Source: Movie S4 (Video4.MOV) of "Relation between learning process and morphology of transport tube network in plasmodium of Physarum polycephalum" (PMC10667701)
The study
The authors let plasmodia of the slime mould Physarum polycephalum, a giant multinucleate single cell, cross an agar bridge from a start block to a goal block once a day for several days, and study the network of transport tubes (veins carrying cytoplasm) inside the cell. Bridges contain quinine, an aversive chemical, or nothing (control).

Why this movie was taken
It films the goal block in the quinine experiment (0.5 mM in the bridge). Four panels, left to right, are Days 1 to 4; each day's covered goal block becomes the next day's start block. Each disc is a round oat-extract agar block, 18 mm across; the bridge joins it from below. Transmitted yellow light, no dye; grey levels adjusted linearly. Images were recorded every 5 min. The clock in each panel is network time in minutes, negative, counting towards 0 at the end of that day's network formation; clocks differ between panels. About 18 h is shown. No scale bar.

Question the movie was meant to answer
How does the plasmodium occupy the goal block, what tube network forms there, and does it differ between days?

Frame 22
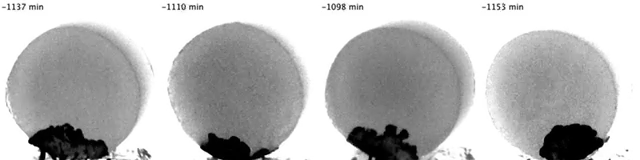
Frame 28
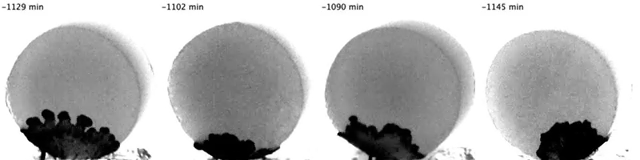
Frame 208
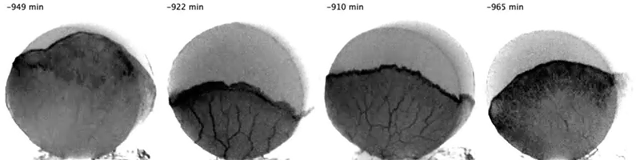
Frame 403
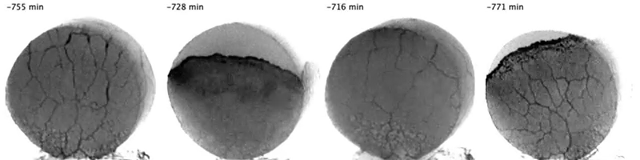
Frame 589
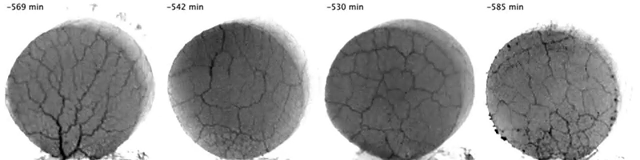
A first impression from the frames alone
Halted fronts leave a vein just behind the old edge, recording where the cell paused. Seen: the Day 4 kymograph has a staircase of halts and short surges. After the last step the dark level near the third halt persists as a thick transverse vein until about frame 560, well after the margin moved on. A fainter persistent level follows near the preceding dense zone. Day 1 has an arched vein behind the new margin at frame 251, and Day 2 a thick one by frame 470. Inference: a pause may gel or load the rim enough to become a tube, so network geometry could carry a temporary record of growth history. The Day 4 vein lasts roughly 110 min after the surge, then is lost, so the record seems erasable.

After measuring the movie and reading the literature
Long pauses often leave cross-veins in slime mould
In two films of a spreading slime mould, 6 of 8 pauses of the cell's edge lasting 46 minutes or more left a clear transport vein along the abandoned edge, against 1 of 5 shorter pauses.

The cause of these veins is untested: no halt was forced and flow was not imaged. What can be tested is whether a resting edge leaves a vein, and often it does.

A plasmodium covering a fresh agar disc does not always spread smoothly. First-arrival maps show the edge stopping and then surging, with halts starting every 62-86 frames, about one minute each. A thick dark rim gathers during each long halt. I followed veins parallel to the old front using arrival-time contours as coordinates. A vein stood at 7 of 13 halted positions, stronger than at any of 468 non-halted positions; 6 of 13 also beat every shifted, mirrored or sliding contour test clearly. Clear veins lay within 0-2 pixels of the halted rim. On Day 4 the rim breaks up at frames 441-451 and a continuous tube joined to longitudinal veins is there by 461.

Vein strength rises with halt duration (Spearman 0.82, n=13; partial 0.73 after distance along the disc). Six of eight halts of at least 46 frames left clear veins, against one of five shorter ones, but that cut-off is post hoc (Fisher p 0.10), and the halts come from only two lineages. Day 2's fourth halt left nothing and Day 4's first only a trace.

The control movie agrees, with less weight: of three halts one left a clear vein, one a marginal vein and one none. Control Days 1-2, without late halts, show no band. Quinine is not required.

Some measurements speak against a strong reading. Brightness followed the rest of the network in only 2 of 7 clear veins. In the last 300 frames, old-edge sites with a clear vein were not distinguishable from those without, so any record is temporary. Distance along the disc is partly confounded with dwell. The first reader's lifetime is also wrong: the Day 4 vein is thinner but present at frame 601 and later rerouted.

Gelled rim material and lateral flow between dead-ended veins both remain possible. Slime residue is unlikely, since the line fades, returns and joins the network.

The paper plots late tubes at 70-80 degrees (Fig. 7F-H) and reports longer covering on later days, but attributes the mesh to lost bridge connections and nutrient; the text read does not mention halting edges. Searches found no report, though older Physarum work is poorly covered and several source figures were not opened. The next test is a removable barrier that forces halts of set duration.

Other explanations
1. Flow-reinforced collector: longitudinal veins end at a halted edge and lateral flow widens a link. For: vertical veins end on the cross-vein, which fades and returns. Against: nothing measured. A form of the best reading; 0.4.
2. Late position or disc-edge confinement. For: position-strength rho 0.64, p 0.02; most clear veins lie near the far edge. Against: partial 0.37; control Days 1-2 cross the same zone without a halt or band; the Day 2 vein is about 70% of the way across. 0.18.
3. Slime residue or agar mark. For: no synchrony in 5 of 7 clear veins. Against: joins the network, fades and reappears, later rerouted. 0.07.
4. Chance mesh vein. For: control Day 3 fails the sliding test. Against: six halts beat all nulls. 0.04.
5. Display or splice artefact. Against: two movies, fixed position, no near-duplicates among the decoded (every second) frames. 0.01.
Rival 1 overlaps the best reading, so figures do not sum to 1.

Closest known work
PMC10667701 (source, opened): nearest. Same: movies, late transverse tubes, longer covering. New here: position and timing of some of those tubes at halted edges.
PMC7810851 (passages opened): Physarum exploration alternates between refinement and generation of pseudopods. Differs: the passages returned describe no vein at a former edge.
PMC8789834 (passages opened): 'stepwise' is a two-phase design model, not halting fronts.
PMC11879620, PMC6478327, PMC11528663, PMC3937557 (search openings only): none mentions it.
From memory, unchecked: work on memory in Physarum tube diameters and on frontal extension dynamics. Margin tubes of a stationary plasmodium may be familiar to specialists.

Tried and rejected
Every halt leaves a vein: rejected (7 of 13). Loss at frame 560: rejected (visible at 601). Lasting imprint on the final network: not supported (final ridge percentiles do not separate sites with and without a clear vein). Synchrony as proof of a live tube: inconsistent (2 of 7 clear veins). Early-halt overlap nulls were contaminated by the next rim, so the ridge null was used. Automatic lifetimes allow gaps and later veins and were not used. One Day 4 halt was printed twice; duplicate removed in a check. Movie S2 untestable.

